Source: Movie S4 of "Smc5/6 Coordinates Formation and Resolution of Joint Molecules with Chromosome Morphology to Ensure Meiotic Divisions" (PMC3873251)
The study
The authors deplete single components of the Smc5/6 complex, a relative of cohesin and condensin, specifically in meiosis, and test what the complex does in meiotic recombination and chromosome behaviour. Depletion is done by putting the gene under the CLB2 promoter, which is strongly repressed in meiosis.

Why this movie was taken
It is one of a set of live recordings of wild-type and depleted cells. This one shows an nse4 cell (strain Y3630, SK1 background), depleted of the kleisin subunit Nse4. H2B-mCherry (magenta) marks the DNA; Tub1-GFP (green) marks tubulin, and so the spindle. The colours are shown on a pale background, and overlap looks dark. Single panel, maximum projection of 6-7 planes 1 µm apart, deconvolved. Cells spent 6-8 h in sporulation medium before imaging at 30°C. The methods give intervals of 5 min for 90 min, then 20 min for 80 min, then 45 min for 90 min; whether this file follows that exactly is unsure, and many frames are repeats. No clock or scale bar is visible in the frames checked.

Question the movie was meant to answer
How do the DNA and the spindle behave over time during meiosis in a cell depleted of Nse4?

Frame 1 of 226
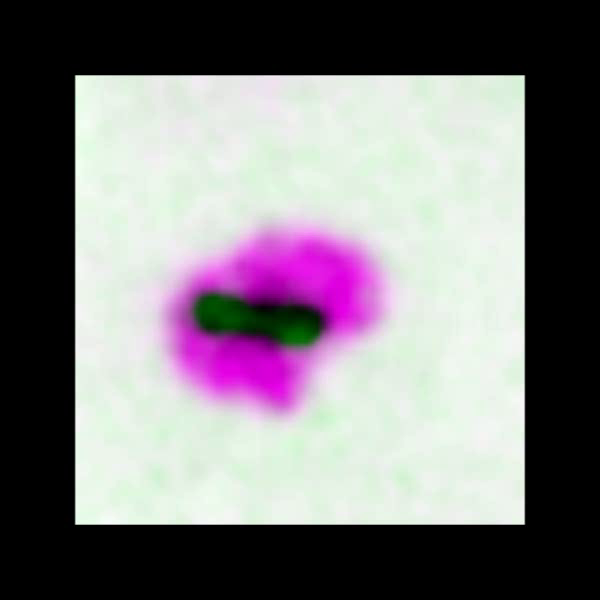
This diploid yeast cell appears to be at or near metaphase I, with a short bipolar spindle assembled but its chromosomes not yet pulled apart. Tub1-GFP forms one compact bar with thickened ends, as expected where microtubules converge on the two spindle pole bodies, and it lies within a single, lobed H2B-mCherry mass. The lobes beside the spindle are not two segregated sets, since DNA remains continuous around one pole.

Yeast keeps its nuclear envelope during meiosis, so the spindle works inside the nucleus. Normally, crossovers and cohesin hold homologues together under tension. Separase then cleaves the cohesin kleisin Rec8 along chromosome arms, homologues separate as the spindle elongates, and two meiosis II spindles later part the sister chromatids. Separation also requires that DNA joint molecules left by recombination be resolved.

Nse4 bridges the Smc5 and Smc6 heads, so its depletion should disable the complex. The movie asks whether the DNA divides when the spindle elongates. If links between chromosomes persist, the spindle could lengthen while the chromatin stretches or stays together. This frame cannot show such links: undivided DNA around a short spindle is also normal before anaphase I.

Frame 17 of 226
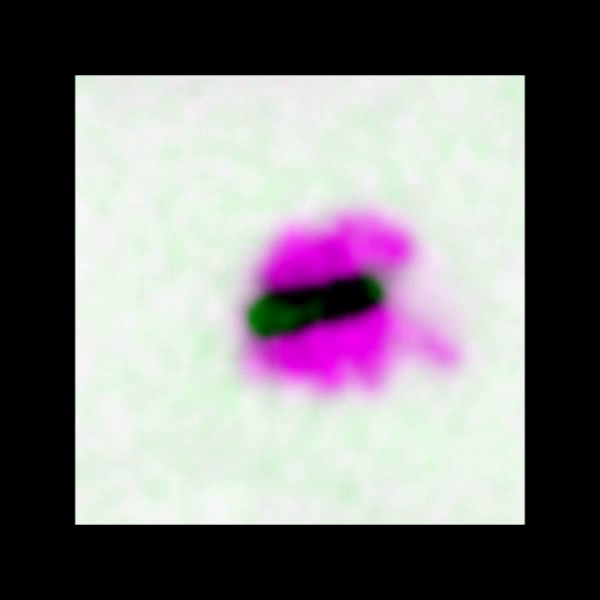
The cell is still holding at or near metaphase I: the spindle has turned within the cell but has not clearly elongated, so anaphase I has not begun. Its Tub1-GFP bar keeps about the same length, and H2B-mCherry flanks it on both sides rather than collecting at the poles. Nucleus and spindle shifted together, probably through cytoplasmic microtubules or actin-driven nuclear movement.

The chromatin itself is mobile. Its lobes have rearranged along the spindle, and a thin DNA arm now reaches beyond one pole. Faint H2B signal lies between this arm and the lobe opposite, perhaps a chromatin-poor part of the nucleus. The arm could therefore be the ribosomal DNA of chromosome XII skirting the nucleolus, or a chromosome arm drawn out at the nuclear envelope; no marker here distinguishes them. It does not bridge separating DNA masses, so it is not evidence of unresolved joint molecules. That test still awaits spindle elongation.

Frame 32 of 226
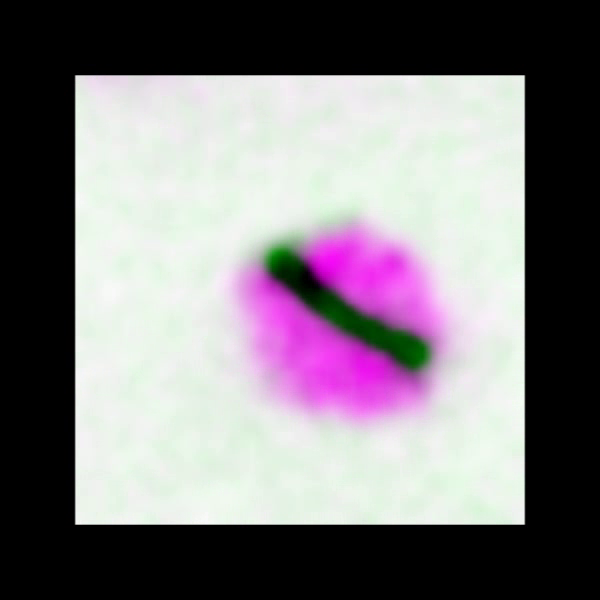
The spindle has begun to lengthen without the DNA dividing. The Tub1-GFP bar is roughly a third longer and thinner, and its poles now reach the edges of the chromatin. This may be early anaphase I, with motors sliding antiparallel microtubules apart, or a stretched metaphase spindle; part of the gain could come from a spindle that was tilted before, which a projection shortens. Its slight bend suggests compression, probably as the poles push against the nuclear envelope.

The H2B-mCherry mass has become rounder, paler and smoother, and still lies along both sides of the spindle, with no set gathered at either pole. The chromatin has therefore spread out, perhaps through looser compaction. The thin arm beyond the pole is no longer distinct, so it was a transient chromatin shape.

Lengthening without segregation is what persistent DNA links would predict, but homologues that have only just been released, or have not yet been released, could look the same at this modest length.

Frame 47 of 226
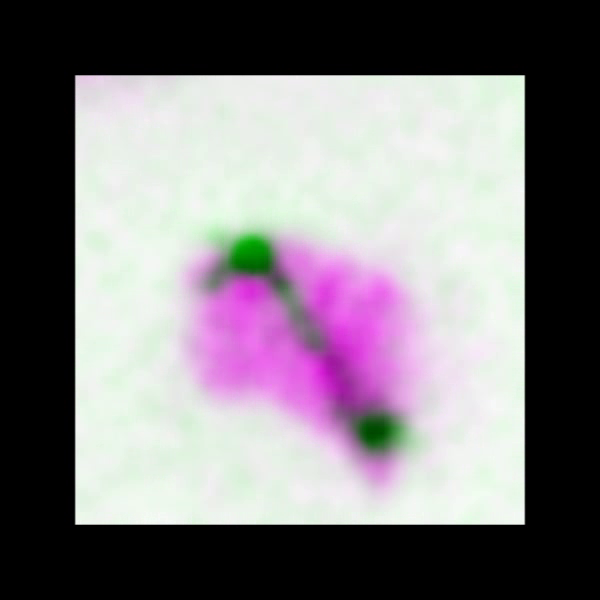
The spindle has probably entered anaphase I, and the chromatin has stretched along it without dividing. The poles are about 30% farther apart, and Tub1-GFP is now concentrated at both of them, joined by a thin, faint midzone. This favours anaphase over the stretched metaphase considered earlier: kinetochore microtubules have probably shortened into the poles while a few sliding interpolar microtubules remain. Elongation is limited, though: the spindle is not quite twice its metaphase length, against about 3.5 times in the wild-type companion cell (Movie S1), where the DNA had already parted into two masses. A faint rod leaving one pole at an angle is probably a cytoplasmic microtubule bundle.

H2B-mCherry still forms one continuous mass from pole to pole, drawn into a taper that extends just past one pole. That shape suggests centromeres are being pulled while chromosome arms lag behind. Unresolved joint molecules would hold arms together this way; uncleaved cohesin or entangled DNA could too, and neither marker tells them apart. Delay is not excluded: in one Smc5-depleted companion cell (Movie S3) the DNA was also one mass along a lengthening spindle, and parted afterwards.

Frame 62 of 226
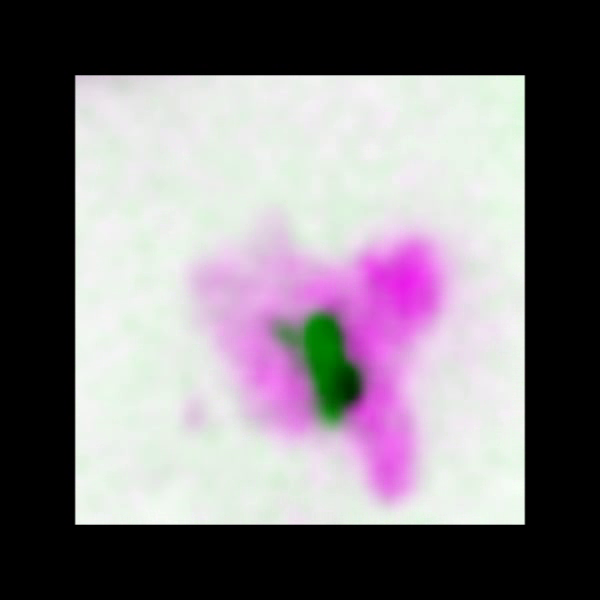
The long spindle has been lost without dividing the DNA, and the cell has probably left anaphase I and begun building meiosis II spindles inside the same chromatin mass. The thin Tub1-GFP midzone and widely spaced poles are gone; instead there is a thick bar about half as long, swollen on one side near one end, with a short faint arm leaving its other end. Normally, the anaphase I spindle disassembles, each pole body duplicates, and two short spindles form in well-separated chromatin masses. Here the bar and its bulge could be two such spindles overlapping, and the arm a cytoplasmic microtubule bundle. Once the midzone no longer pushed, linked chromatin may have drawn the poles together. Another Nse4-depleted cell with marked pole bodies (Movie S7) supports this: its poles parted only a little, came back together, then appeared as two close pairs. A single collapsed, tilted or bent spindle remains possible here, since pole bodies are unmarked.

H2B-mCherry has become three unequal lobes, one a long arm, still joined around the spindle. The lobes no longer follow a pole-to-pole axis, so they are not two segregated sets. Failure to divide through the loss of the long spindle makes simple delay unlikely, though the nature of the links remains unknown.

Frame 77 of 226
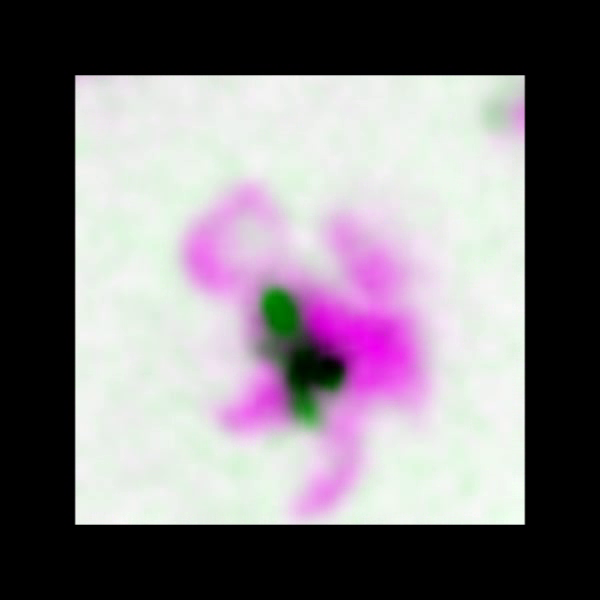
The cell is now more convincingly multipolar, probably in meiosis II, yet its chromatin still has not been shared out. Tub1-GFP has resolved from a thick, bulging bar into an oval body, weakly connected to a branched cluster with two short arms. That arrangement gives at least three tubulin-rich ends, more than one simple bipolar spindle should have, although one arm could be a cytoplasmic microtubule bundle. The oval and cluster may be separate short spindles, or the bar may have begun to lengthen with its midzone thinning. A fragmented or malformed spindle remains possible.

H2B-mCherry has been redrawn into a dense mass beside the cluster and several thin arms, one curling around a DNA-poor space that may be nucleolar. The tubulin ends sit near the centre and not at the tips of these arms, so direct kinetochore pulling does not easily explain them. They are probably trailing chromosome arms or chromatin confined in nuclear lobes. Faint continuity toward the centre fits persistent DNA links, but does not identify them.

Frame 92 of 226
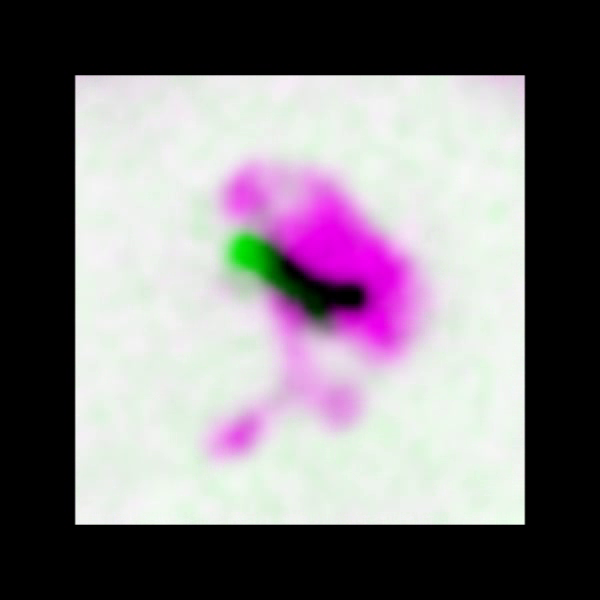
The cell still has a multipolar spindle array, and it has gathered most of its chromatin on one side of the array instead of dividing it between poles. The oval tubulin body and branched cluster now form one continuous, bent Tub1-GFP bar with a forked end, which argues against a fragmented spindle. The fork fits two meiosis II spindles lying almost side by side within undivided DNA, though one bent spindle with a cytoplasmic microtubule bundle could look similar.

The very tip of one end, about a tenth of the array, juts past detectable H2B-mCherry, while the longer fork tip lies within the dense mass. That pole therefore has little DNA gathered at it, as persistent links would predict, but a pole sitting at the nuclear edge could show as small an overhang.

A thin chromatin thread leads away from the array to two small lobes. No spindle reaches them, so they are probably trailing arms or DNA caught in a nuclear extension, perhaps one being shaped by prospore membranes, which are unmarked here. The thread is not an anaphase bridge between poles.

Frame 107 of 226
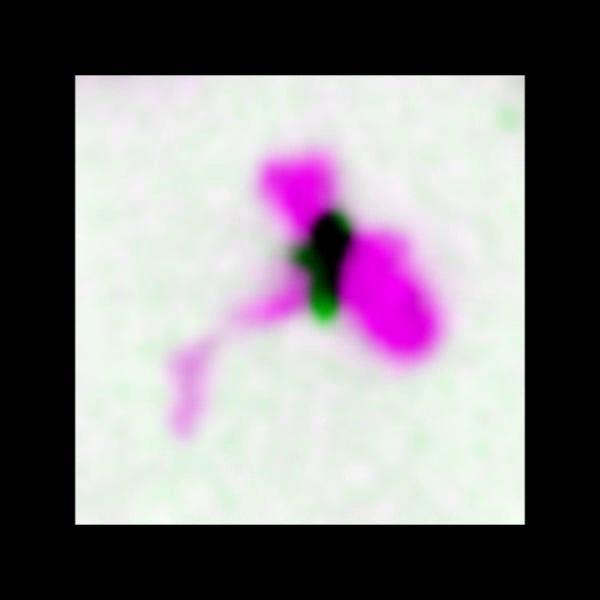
The cell has drawn its spindle array into a compact cluster and still has not divided its DNA, so meiosis II extension is not yet under way. Tub1-GFP now forms a bar about a quarter shorter and thicker, turned within the cell, with a short side branch. Two closely packed meiosis II spindles still fit this shape, but some shortening may be tilt in the projection. Tension from linked chromatin could draw the poles together when outward force weakens.

H2B-mCherry has drawn together into one dense, elongated band, narrow at one end and broad at the other, plus a thin trailing strand. The two ends look like separate unequal lobes only where tubulin overlies the DNA between them; H2B itself runs unbroken beneath the array. The array therefore crosses an undivided mass. The strand now ends in one elongated piece, its second lobe having merged or withdrawn. With no spindle reaching that end, nuclear-envelope or prospore-membrane remodelling probably shapes it, though neither is marked.

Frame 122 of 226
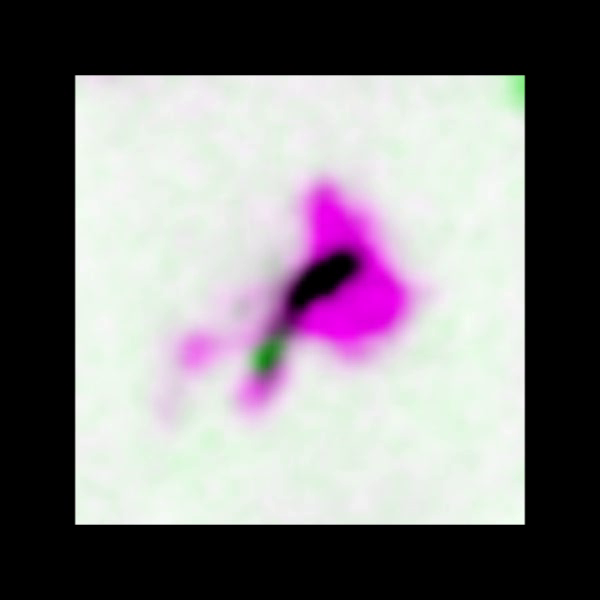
The cell is extending its spindle array, and one tubulin-rich end carries a little DNA while most of the genome stays behind. Tub1-GFP now forms a thick bar embedded in the main chromatin mass, joined by a thin neck to a separate focus; the array is about a third longer and has lost its side branch. One meiosis II spindle may be elongating while the other stays short within the bar, though a single lopsided spindle could look the same.

A small H2B-mCherry piece surrounds and extends beyond the outer focus, and chromatin continues along the neck. This is the best candidate so far for DNA stretched along a spindle, as persistent links would predict. Meanwhile the main DNA band has shortened into one compact, three-cornered mass, either by drawing in or because the nucleus turned in the projection.

The older trailing strand has faded into a small spot and a faint streak, still without a spindle, so that DNA is probably stretched thin or isolated in a nuclear fragment.

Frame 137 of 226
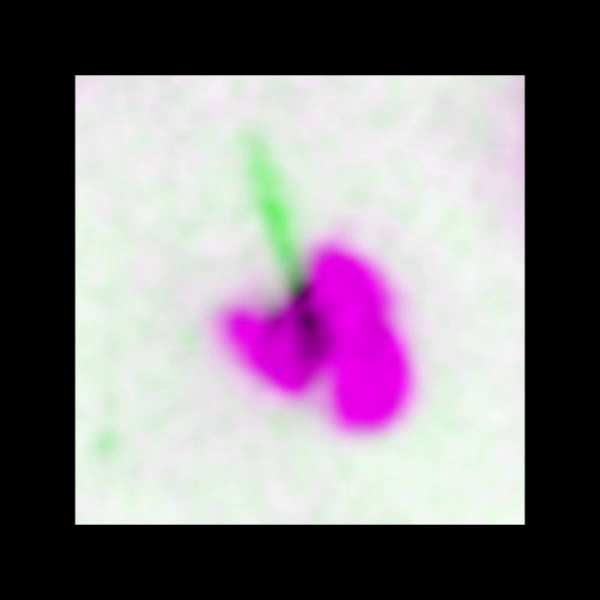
The spindle has elongated, and about half of it now lies free of detectable DNA, so microtubule sliding and chromosome segregation are uncoupled. The Tub1-GFP array is about 40% longer and projects as a thin, tapering bar beyond the chromatin. It is also much dimmer than before and brightest inside the DNA, with no bright focus at its free tip, so it probably is a late anaphase II spindle already losing microtubules; a tubulin-rich midzone cannot be picked out. A second spindle may be hidden in the DNA or already disassembled; a cytoplasmic microtubule bundle is possible but less likely at this thickness. A spindle end also projects past the DNA in a Smc5-depleted companion cell (Movie S2), so this is not peculiar to one cell.

H2B-mCherry forms one continuous body with a large and a smaller lobe around the buried part. Persistent links could hold this DNA back, though lost kinetochore attachment would also leave a pole bare. The rounded lobes may be shaped by the nuclear envelope or prospore membranes. The small DNA extension and the faint strand are gone, probably withdrawn into the mass, which weakens my earlier suggestion of an isolated nuclear fragment.

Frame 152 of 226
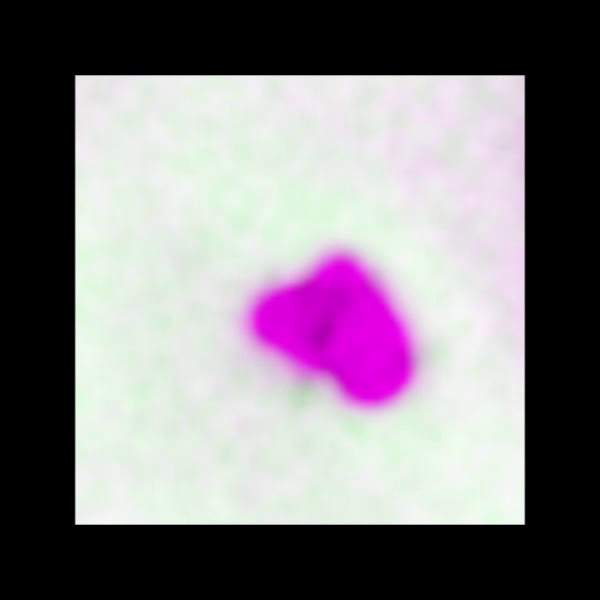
The cell has taken its spindle apart without dividing its DNA, so it has probably left meiosis II with a single undivided chromatin mass. The long Tub1-GFP bar is gone, its signal falling about sixfold, leaving a faint trace over the middle of the DNA and faint patches at the chromatin edge. Falling Cdk activity at meiotic exit normally drives such disassembly. Bleaching may contribute, but would not easily remove a whole bar in one step. A temporary breakdown between spindle cycles remains possible.

The H2B-mCherry lobes beside the former spindle have drawn in, leaving one compact, three-cornered mass. With no spindle wedging or pulling them, linked chromatin within one nucleus would relax this way. The signal is clipped across more than half of this mass, so touching nuclear lobes could hide inside it. No DNA is visible where the bare spindle end had reached, so its elongation delivered no detectable genome there. In other work, Nse4-depleted cells finish meiosis with one DNA mass lying outside four empty spores (PMC3820751), which fits exit without segregation.

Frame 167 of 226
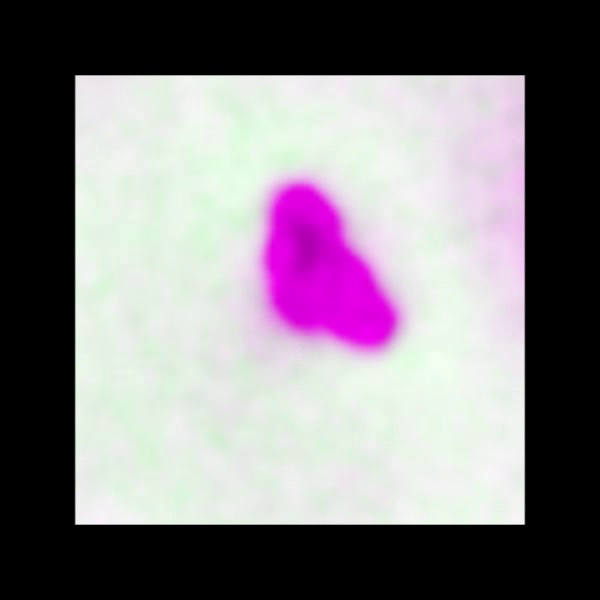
The cell has not rebuilt a spindle, and its DNA remains a single mass, which favours a lasting exit from meiosis II over the temporary breakdown I left open earlier. Only a short, diffuse patch of Tub1-GFP overlaps one lobe of the chromatin. It is probably a remnant of microtubules near the spindle poles or unassembled tubulin in the nucleus, and it has neither the length nor the sharp ends of a working spindle. The faint tubulin patches at the chromatin edge have disappeared too.

The nucleus has shifted and turned, and its H2B-mCherry mass is now longer and narrower, with shallow notches between continuous lobes. With no spindle to pull on it, this reshaping probably comes from cytoplasmic forces, the nuclear envelope or prospore membranes, though none is marked. The notches do not mark new segregation. Loss of the spindle has not released separate sets, as expected if the genome is still physically linked, although confinement in one nucleus would also keep unlinked chromosomes together.

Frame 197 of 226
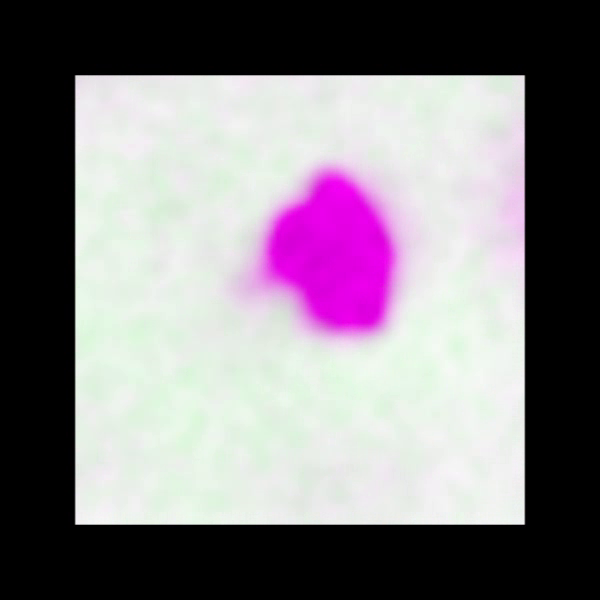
The cell has now lost even its last tubulin remnant and still holds its genome in one mass, so a lasting exit from meiosis II without nuclear division is the best reading. The diffuse Tub1-GFP patch over the chromatin weakened while the mass rounded up, then became undetectable. The last microtubules near the poles have probably depolymerised, or nuclear tubulin has dispersed, though bleaching could contribute to so gradual a loss.

H2B-mCherry first drew in its long lobe, becoming compact, then broadened into continuous shallow lobes. A faint wisp of chromatin now leaves one side. With no spindle visible, this is probably chromatin following a small extension of the nuclear envelope, perhaps pressed by prospore membranes. It also shows that thin chromatin extensions can form without visible spindle pulling, so the earlier trailing strands are weak evidence for DNA links. The stronger evidence remains the repeated failure to divide while spindles elongated.

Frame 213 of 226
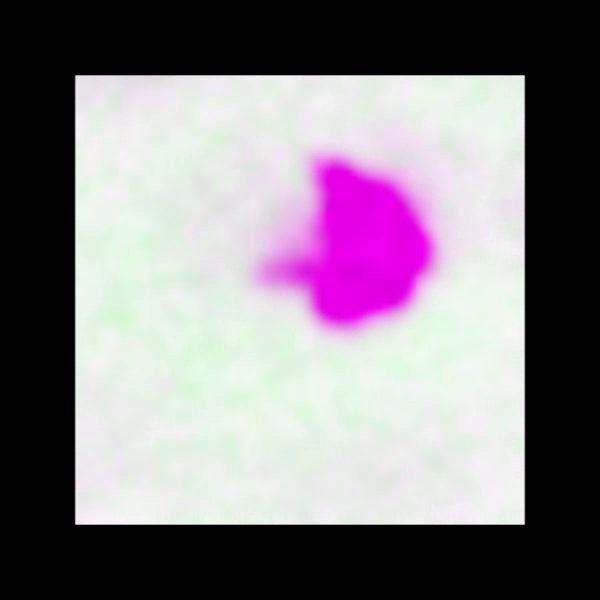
The cell still has one undivided chromatin mass and no detectable spindle, so the failed division has not been rescued, even late in the recording. The chromatin has changed shape without microtubules: the lobe that carried the faint wisp has drawn back into the mass, leaving a flattened side, and the wisp is now a short, denser H2B-mCherry arm. Its tip travelled almost as far as the main mass, in much the same direction, so the arm probably moves with the nucleus and shows no sign of being tethered. It stands out partly because the chromatin beside it has retreated.

Weak H2B signal fills the angle between arm and mass, suggesting a chromatin-poor part of the nucleus, perhaps nucleolar. The arm may therefore skirt that space, as ribosomal DNA can, which weakens my earlier idea that a small envelope extension drew it out; out-of-focus chromatin is also possible. The arm joins no second DNA mass, so it is not a segregation bridge.

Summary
In yeast meiosis, spindles work inside an intact nuclear envelope, and DNA can part only once cohesin is cleaved and recombination joints are resolved. In this Nse4-depleted cell, the spindle cycle proceeded but the nucleus never visibly divided. No clock is shown, so I give frames; the file holds only 15 different images, too few for the full 260-minute schedule, and would span about 70 min if all were 5 min apart. The cell began near metaphase I with a short spindle inside one chromatin mass (frames 1-17). The spindle lengthened from frame 32 and looked like anaphase I by frame 47, with bright poles and a thin midzone, but reached less than twice its metaphase length while chromatin stretched from pole to pole undivided. Shorter, branched, probably meiosis II arrays followed (62-107), within one irregular mass with trailing strands. The array extended again (122-137), leaving about half of it free of detectable DNA. By 152 it had disassembled and the DNA was compact. Residual tubulin then faded, and one reshaping DNA mass remained through 213. Persistent DNA links would explain this, but were not seen directly.

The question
The movie answers the behavioural question clearly for this one cell: spindles assemble, elongate and disassemble, but the DNA is stretched and reshaped without separating into sets. Frames 47 and 137 show elongation without division, 107 shows DNA running unbroken beneath the array, and 152 and 213 show one mass after spindle loss, though clipped signal could hide touching lobes there. The wild-type companion (Movie S1) divides into two, then four. Smc5-depleted cells vary: one stays mostly joined (Movie S2), the other parts unevenly (Movie S3). Two meiosis II spindles were never clearly resolved here, but another Nse4-depleted cell ends with four pole bodies (Movie S7). The movie does not show the cause. In other work, deleting SPO11 abolished the segregation block of Nse4-depleted cells (PMC3820751), which points to recombination intermediates; cohesin could still contribute. More cells are needed.

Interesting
1. Half of a spindle projected beyond detectable DNA (137), whereas one end carried a little chromatin in the previous image (122); whether it is the same end cannot be told. Kinetochores may have detached or been held back by linked arms. The bare end is fairly certain, the cause is not. Imaging Mtw1 and Spc42, plus a tagged centromere, would show whether centromeres reach that pole.

2. The spindle cycle continues despite failed segregation, with extension, shortening and re-extension before loss (47-152), so undivided DNA does not seem to block meiotic progression. I am fairly sure: Nse4-depleted cells elsewhere make four empty spores (PMC3820751), and in Movie S7 Rec8-GFP fades as the poles come back together and before they show as two pairs. Bleaching complicates that fading, and it does not show whether arm cohesin goes late. Rec8 and Pds1 imaged with H2B and spindle in the same cell would test it; forced Rec8 cleavage would test whether recombination links alone hold the DNA.

3. Thin chromatin arms formed without a spindle at their tips, and one persisted or re-formed after spindle loss (77-107, 213). Smc5-depleted cells show them too (Movie S2). They could be ribosomal DNA beside the nucleolus, or chromatin in envelope extensions. Identity is a guess; rDNA, nucleolar, nuclear-pore and prospore-membrane markers would distinguish these.

